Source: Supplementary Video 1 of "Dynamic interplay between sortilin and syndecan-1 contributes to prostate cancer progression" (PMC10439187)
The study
The authors compare human prostate cell lines (non-malignant PNT2, androgen-sensitive LNCaP, androgen-insensitive PC3) and ask how sortilin, a Golgi and endosome sorting receptor, and syndecan-1, a cell-surface and endosomal proteoglycan, relate to glucose and lipid metabolism.

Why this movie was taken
It is the live-cell part of the work on sortilin and the glucose transporter GLUT4, following experiments on fixed cells. A live LNCaP cell was co-transfected with plasmids for sortilin-GFP (green) and GLUT4-mCherry (red); yellow is where the two signals overlap. It was kept at 37 °C and 5% CO2 and imaged by confocal microscopy with a 60x oil objective and 3x zoom, for 5 min with no delay between frames; the exact frame interval is not given. There is one panel, with no printed clock. A dotted ellipse marks an area at the upper edge of the cell; the text provided does not explain it. Scale bar 10 µm.

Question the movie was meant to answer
Where are sortilin and GLUT4 in the living cell, and do the structures carrying them move, and if so, where and together or apart?

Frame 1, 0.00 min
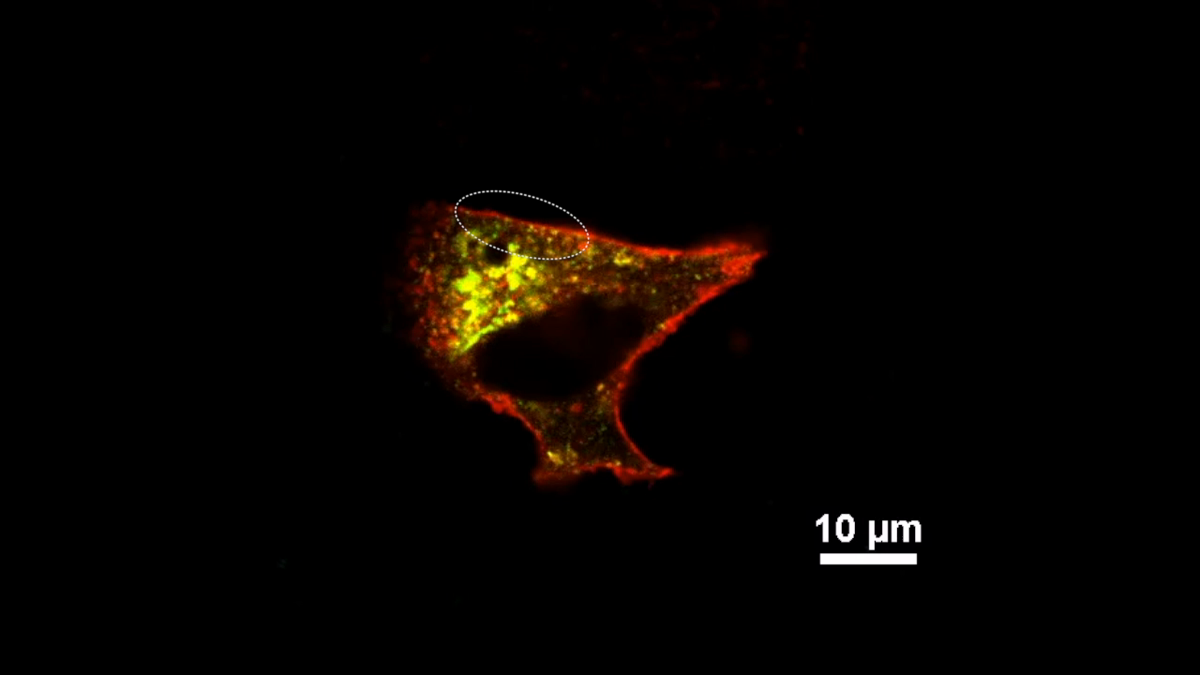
This LNCaP cell is sorting two membrane proteins that share its interior but part company at the surface. Sortilin is a receptor that normally shuttles cargo between the trans-Golgi network and endosomes; GLUT4 is a glucose transporter that imports sugar only when it sits in the plasma membrane. In fat and muscle cells, sortilin helps form the storage vesicles that hold GLUT4 until insulin sends them to the surface; whether prostate cancer cells use a similar route is what the movie probes.

Here, GLUT4-mCherry outlines almost the whole plasma membrane, including the pointed extensions, so much of the transporter is already at the surface. Sortilin-GFP is not evident there. It concentrates beside the dark, unlabelled nucleus in clumps and a ribbon hugging the nuclear edge, probably Golgi and neighbouring endosomes, where GLUT4 overlaps it heavily. Small puncta, some carrying both proteins and some mainly GLUT4, fill the cytoplasm between this cluster and the membrane, including the ellipse. They are probably transport vesicles or endosomes.

Both proteins are overexpressed, which could swell the Golgi pool or push GLUT4 to the surface, and overlap at this resolution does not prove a shared vesicle. Direction of travel cannot be read from one frame.

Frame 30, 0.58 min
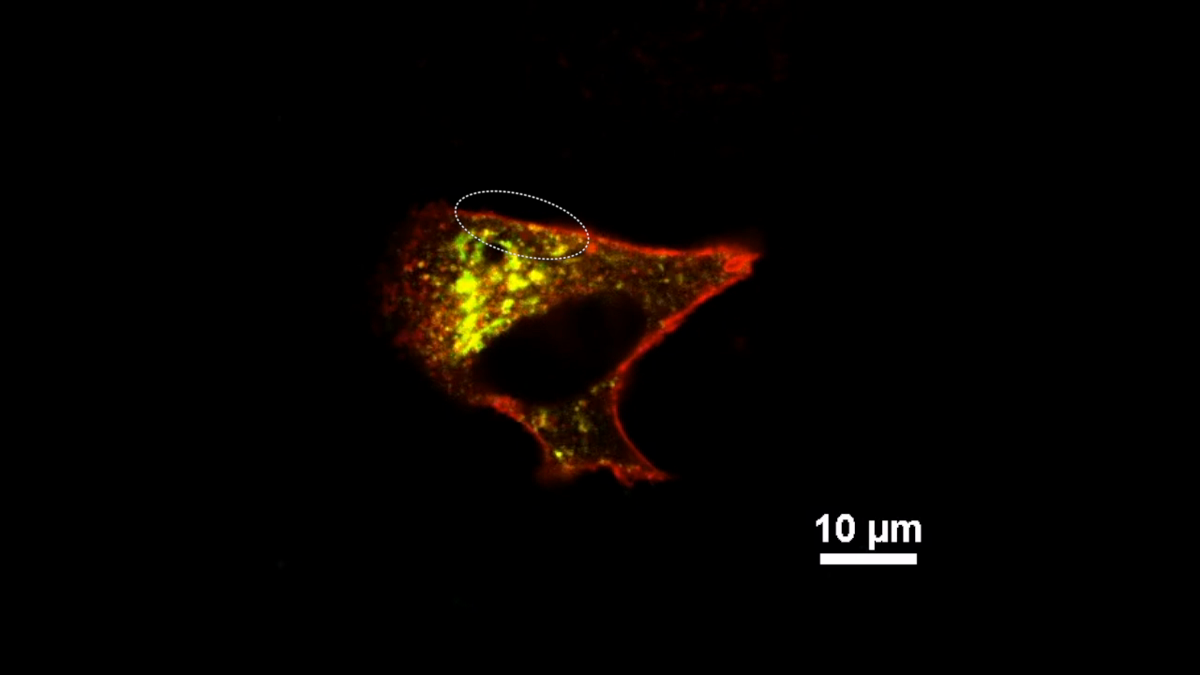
The cell keeps its central sorting compartment in place while the small carriers around it turn over quickly. The perinuclear sortilin–GLUT4 clumps hold their positions, as expected of Golgi and clustered endosomes, whereas peripheral puncta rearrange within about six seconds, too fast to follow individually at this sampling. Under the membrane in the ellipse, a fine scatter of puncta gives way to fewer, larger structures carrying both proteins. Endosomes may be arriving or fusing there, but neither event is resolved. In the lower extension, a ring about 1 µm across carrying both signals is distinct at 0.28 min and no longer evident at 0.38 min. It resembles an endosome with both proteins in its limiting membrane, which supports a shared compartment more strongly than overlapping dots do.

GLUT4 still lines the surface and sortilin still does not, so no net delivery is evident. The broader left margin and reshaped clumps at 0.58 min appear together, so a focus shift may explain them.

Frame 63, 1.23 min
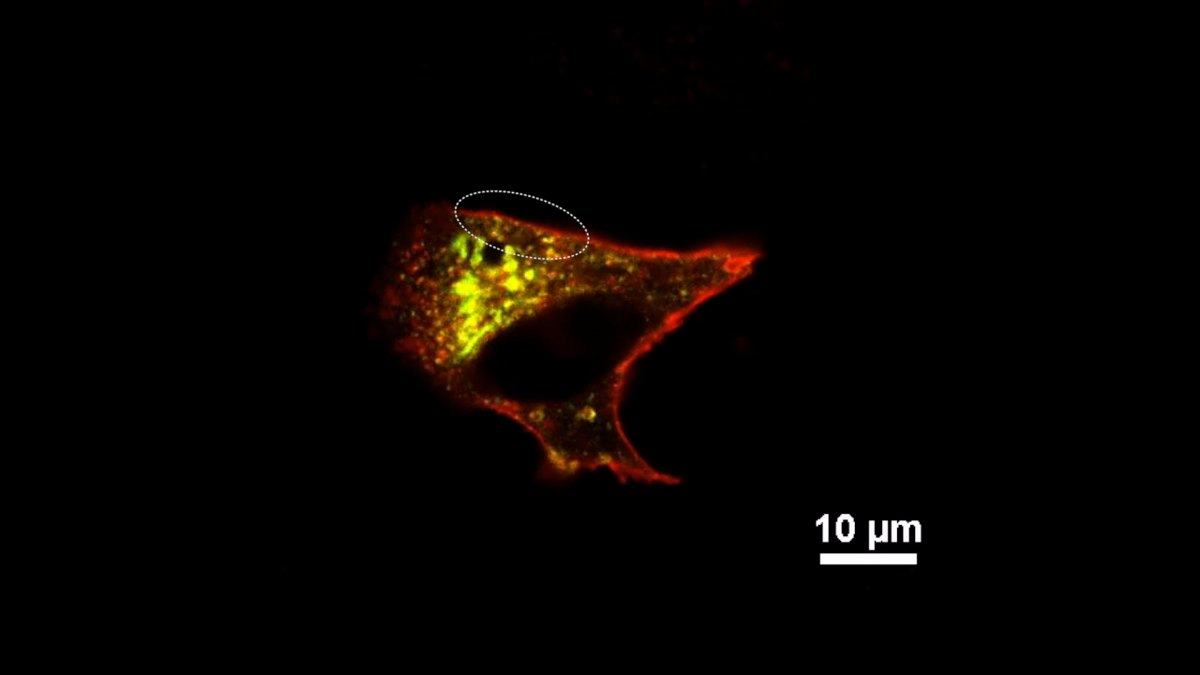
The cell keeps both proteins together on endosome-like carriers that move through a stable sorting region. In the lower extension, two rings about 1 µm across carry sortilin and GLUT4 side by side at 0.91 min. One fades from view by 1.01 min, and two are distinct again at 1.23 min. Their recurrence supports the earlier reading of endosomes with both proteins in the limiting membrane. It also suggests that rings drift through the optical section rather than dissolve, though their identity from frame to frame is uncertain.

At the tip of this extension, a sortilin-rich spot gives way to several mixed puncta just inside the membrane. Carriers probably gather there, but no fusion is resolved. The GLUT4-lined corner lengthens by roughly 1 µm, mostly by 1.0 min, suggesting slow protrusion, although refocusing could contribute.

Beside the nucleus, the main clumps stay put, while the sortilin-rich strands near the ellipse carry less GLUT4, so the two overlap only partly even here. Puncta in the ellipse keep reshuffling without a clear net direction.

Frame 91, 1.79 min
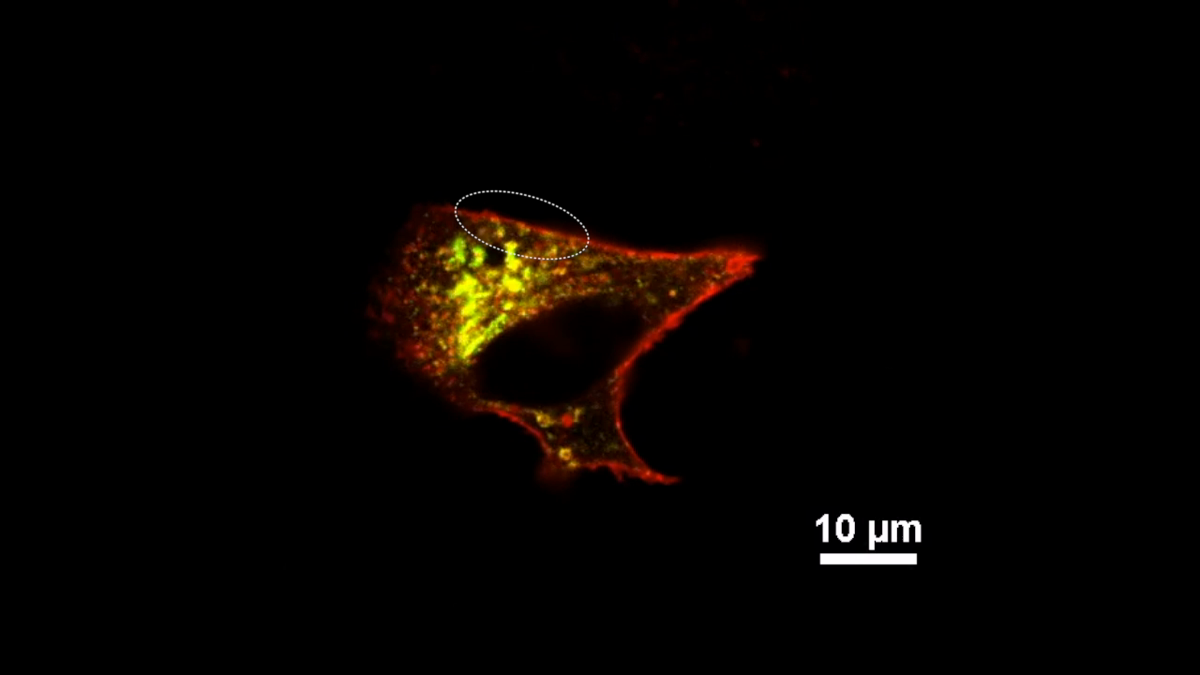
The cell now shows that a GLUT4-rich carrier can move with little visible sortilin. In the lower extension, a filled body about 1 µm across, bright in GLUT4, becomes distinct by about 1.3 min beside a ring carrying both proteins. It moves about 3 µm toward the nucleus and away from the ring by 1.6 min, in jumps separated by pauses, then swings back 2–2.5 µm between 1.69 and 1.79 min, roughly 0.4 µm/s. That speed and reversal suggest opposing microtubule motors. The filled shape suggests a multivesicular body or lysosome: maturing endosomes move membrane proteins bound for degradation into internal vesicles and keep recycling ones in the rim [PMC2577128]. GFP is quenched in lysosomes while mCherry survives [PMC6961211], so sortilin internalised there could be present but hidden.

The neighbouring ring barely moves and is visible throughout, so at least one shared endosome is long-lived. The second loses its outline by 1.51 min, through remodelling or leaving focus. At the tip, the mixed cluster resolves into a ring just inside the membrane, with no visible fusion.

GLUT4-rich rows beside the nucleus are clearer at 1.79 min, perhaps carriers on tracks, though focus may contribute. The ellipse shows no net direction.

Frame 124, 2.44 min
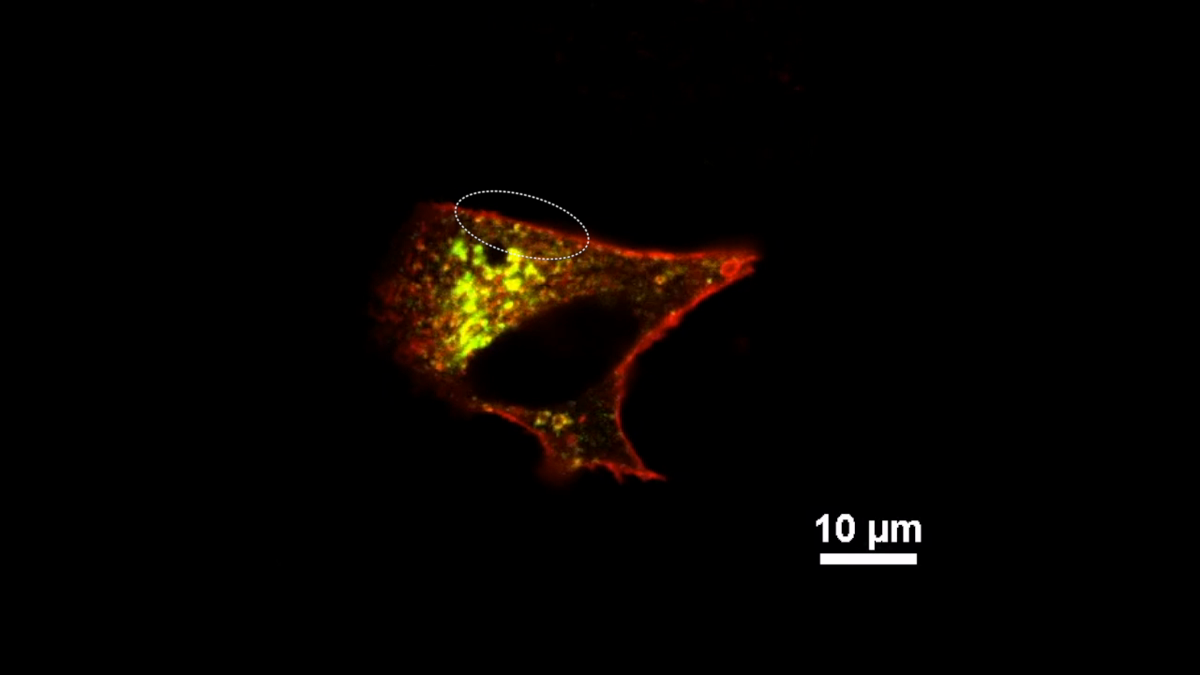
The cell moves shared endosomes around a GLUT4-rich neighbour without visible mixing. In the lower extension, a ring carrying both proteins is distinct against the GLUT4-rich body by about 1.9 min. Ring and body shift together toward the nucleus by 1–2 µm at 1.94 min and partly return; the ring then moves around the body toward the long-lived ring, about 2 µm between 2.00 and 2.44 min (below 0.1 µm/s). The rings end side by side with separate outlines, perhaps tethered but not visibly fused. The body gains no evident sortilin. It dims from 2.36 min but stays visible, while a smaller GLUT4-rich body appears about 2 µm away, either a fragment or another body entering focus.

At the tip, the shared ring pulls about 1 µm inward by 1.87 min, then is lost, so it leaves the membrane without visible delivery. In the arm toward the right-hand point, a ring carrying both proteins appears to run about 2 µm toward the cell body from 1.87 to 1.94 min, roughly 0.5 µm/s, then lingers within about 1 µm. Shared carriers may therefore also make fast runs between pauses.

In the right-hand point, GLUT4 outlines a loop nearly 2 µm across with little sortilin, perhaps a large endocytic vacuole or a membrane fold. The lower corner shortens by about 1.5 µm. Perinuclear GLUT4 rows become less distinct; the ellipse shows no net direction.

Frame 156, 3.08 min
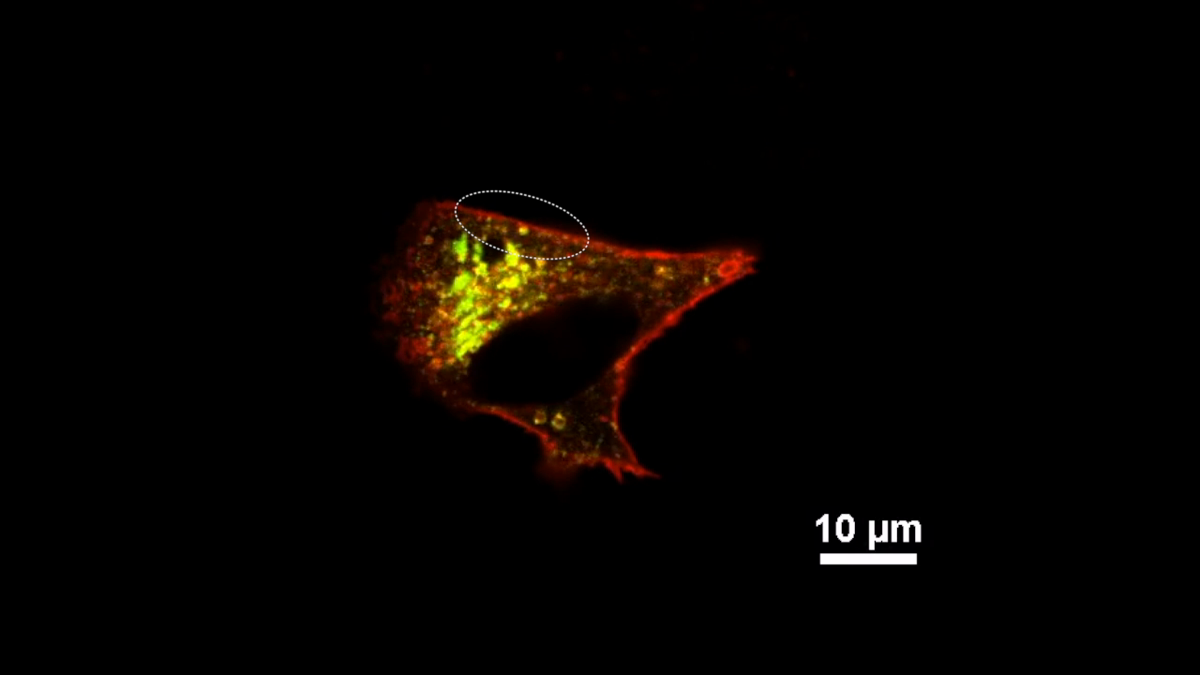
The cell holds two sortilin–GLUT4 endosomes near each other without merging them. In the lower extension, the newer ring stays distinct, while the long-lived ring nearer the membrane fades from about 2.5 to 2.7 min and is distinct again by 2.80 min. By 3.08 min there are two outlines about 2 µm apart with a small gap, which argues against fusion and leaves any tethering brief or loose. The newer ring shows short projections at 2.50 and 2.80 min and an unevenly bright rim at 2.86–2.94 min. These may be recycling tubules or docked vesicles, but none is seen to detach. The larger GLUT4-rich body is last evident near 2.66 min, whereas the smaller one remains nearby until about 2.94 min.

At the tip, a punctum carrying both proteins sits just inside the membrane through 3.02 min, then is no longer evident. It could have left or fused, but no spreading signal shows delivery. In the ellipse, an irregular ring nearly 2 µm across carrying both proteins appears at 2.94 min, and by 3.08 min a compact body carrying both lies about 1 µm beneath the membrane. One compartment condensing and approaching the surface would fit, but continuity is not resolved.

The GLUT4 loop in the right-hand point persists, and the lower corner retracts slightly further.

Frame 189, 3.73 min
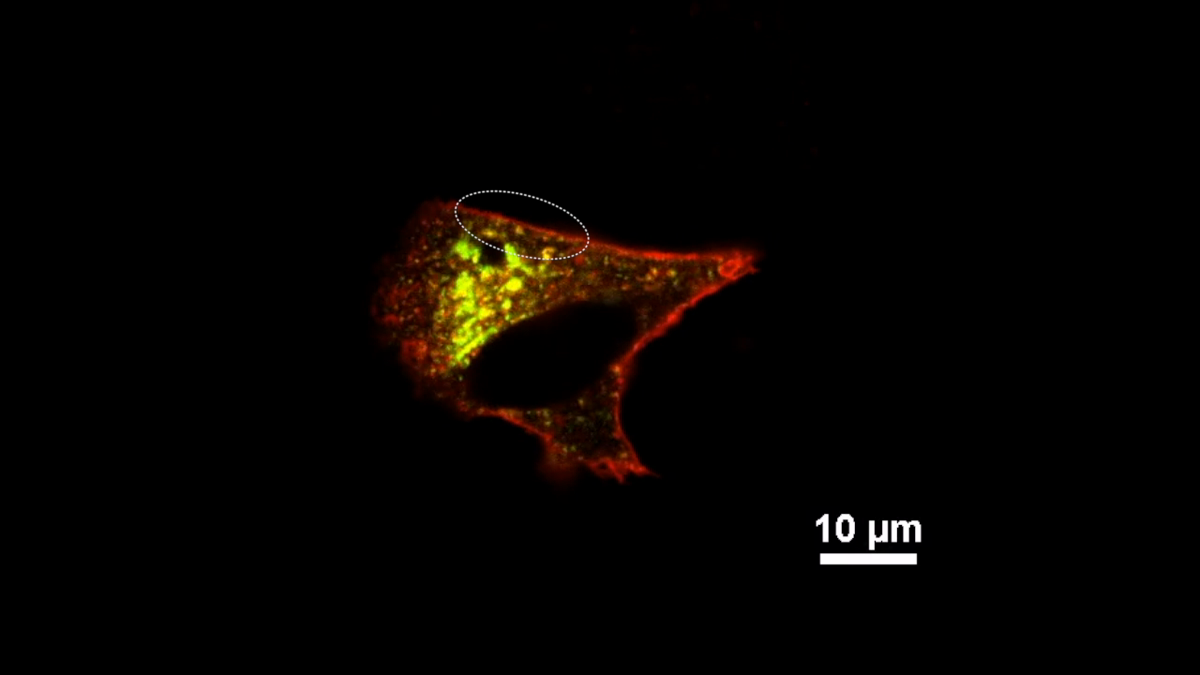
The cell loses its two shared endosomes from view while similar carriers become distinct elsewhere, so this population looks dynamic even though individual members can last for minutes. In the lower extension, both sortilin–GLUT4 rings remain separate through 3.29 min and weaken by 3.41 min. One ring is still clear at 3.51 min, but neither is evident by 3.73 min, when only small puncta remain. The rings may have tubulated or broken into carriers, but no intermediate is resolved and drift out of focus is equally possible. A GLUT4-rich body with little sortilin sits against the ring at 3.51 min; whether it is one of the earlier bodies is unclear.

In the ellipse, the compact body beneath the membrane is still present at 3.15 min and gone by 3.21 min. The adjacent membrane gains no GLUT4 signal, so delivery is not supported. Another structure carrying both proteins becomes clear at the ellipse's inner edge by 3.73 min, about 2 µm from the membrane, with no visible docking. In the arm toward the right-hand point, a GLUT4-rich ring with some sortilin is distinct from about 3.4 to 3.65 min, then gone.

Parallel sortilin-rich strands along the nucleus, clearest at 3.41–3.61 min, fit a Golgi ribbon. Surface sortilin is still not evident, and the lower corner retracts by nearly another 1 µm.

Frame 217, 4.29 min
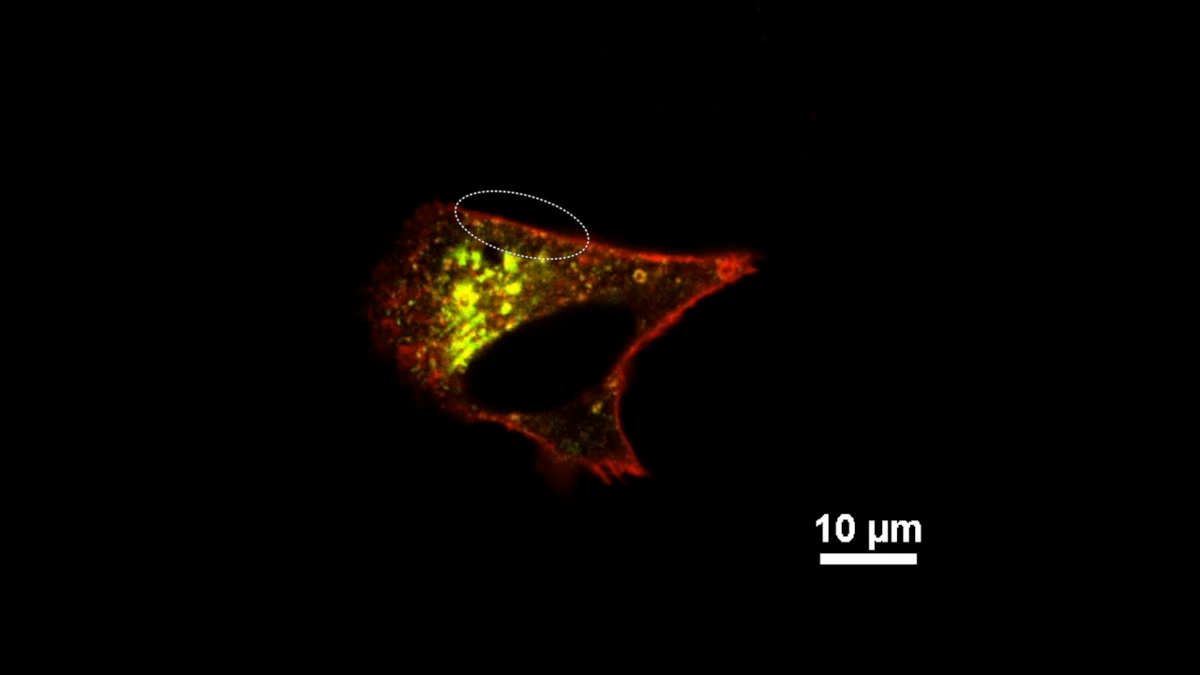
The cell again sorts sortilin and GLUT4 onto shared, ring-shaped endosomes while keeping a GLUT4-rich compartment apart. In the arm toward the right-hand point, a hazy patch at 3.91–4.11 min sharpens into a ring carrying both proteins by 4.19 min, shifting by no more than about 1 µm. This looks more like an endosome entering focus than one newly assembled.

Near the neck of the lower extension, a patch at the plasma membrane becomes a distinct carrier with GLUT4 and some sortilin by 3.87 min. It stays against the membrane through 4.23 min, and at 4.29 min is still there as a beaded, less regular outline. Holding position for about 25 s suggests docking or tethering, but no spread of signal along the membrane marks fusion. A filled, GLUT4-rich body is bright in the lower extension only at 4.19 min, perhaps the earlier body passing through focus.

In the ellipse, larger mixed structures, including an elongated one at 4.11 min, give way to finer puncta, with no net delivery. Golgi-like strands stay in place, and GLUT4-lined spikes at the retracted lower corner are probably retraction fibres.

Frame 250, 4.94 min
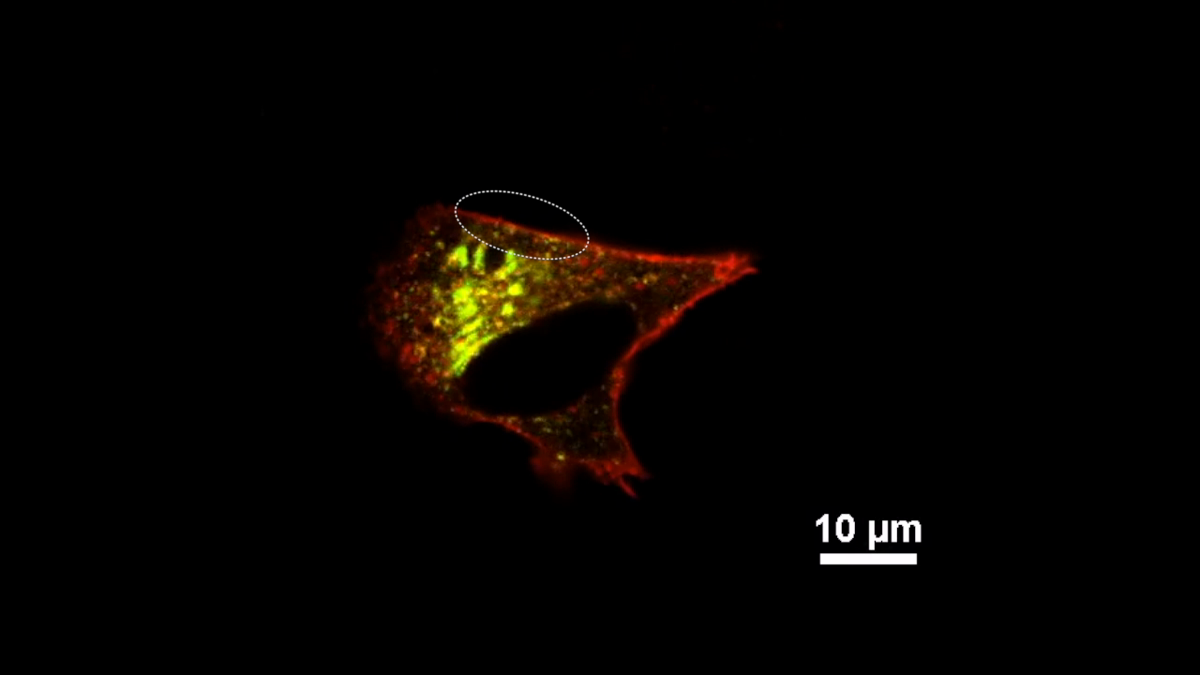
The cell keeps a shared carrier at the plasma membrane for about a minute, and GLUT4 then marks the membrane where it sat. At the neck of the lower extension, the ring carrying both proteins is distinct through 4.86 min within about 1 µm of its first position, bringing its hold to about 60 s and strengthening the tethering interpretation. From 4.72 min a GLUT4-rich, sortilin-poor patch lies between ring and membrane. By 4.94 min the ring has lost its outline, leaving GLUT4-rich patches along about 2 µm of membrane. This could be delivery, but no signal spreads outward and a separate GLUT4-rich body would look similar.

In the arm, the shared ring becomes beaded by 4.50 min. A GLUT4-rich body lies against it by 4.72 min, the ring opens into a C shape by 4.78 min, and only irregular mixed pieces remain at 4.94 min. The ordered changes favour endosome remodelling, perhaps involving a late endosome or lysosome, over simple loss of focus.

At the lower corner, a GLUT4-lined spike lengthens over successive images from 4.64 min, by about 1 µm. This steady advance suggests a filopodium.

Golgi-like strands near the ellipse look more elongated and sortilin-rich but stay put. The ellipse shows no net outward traffic, and surface enrichment is evident only for GLUT4.

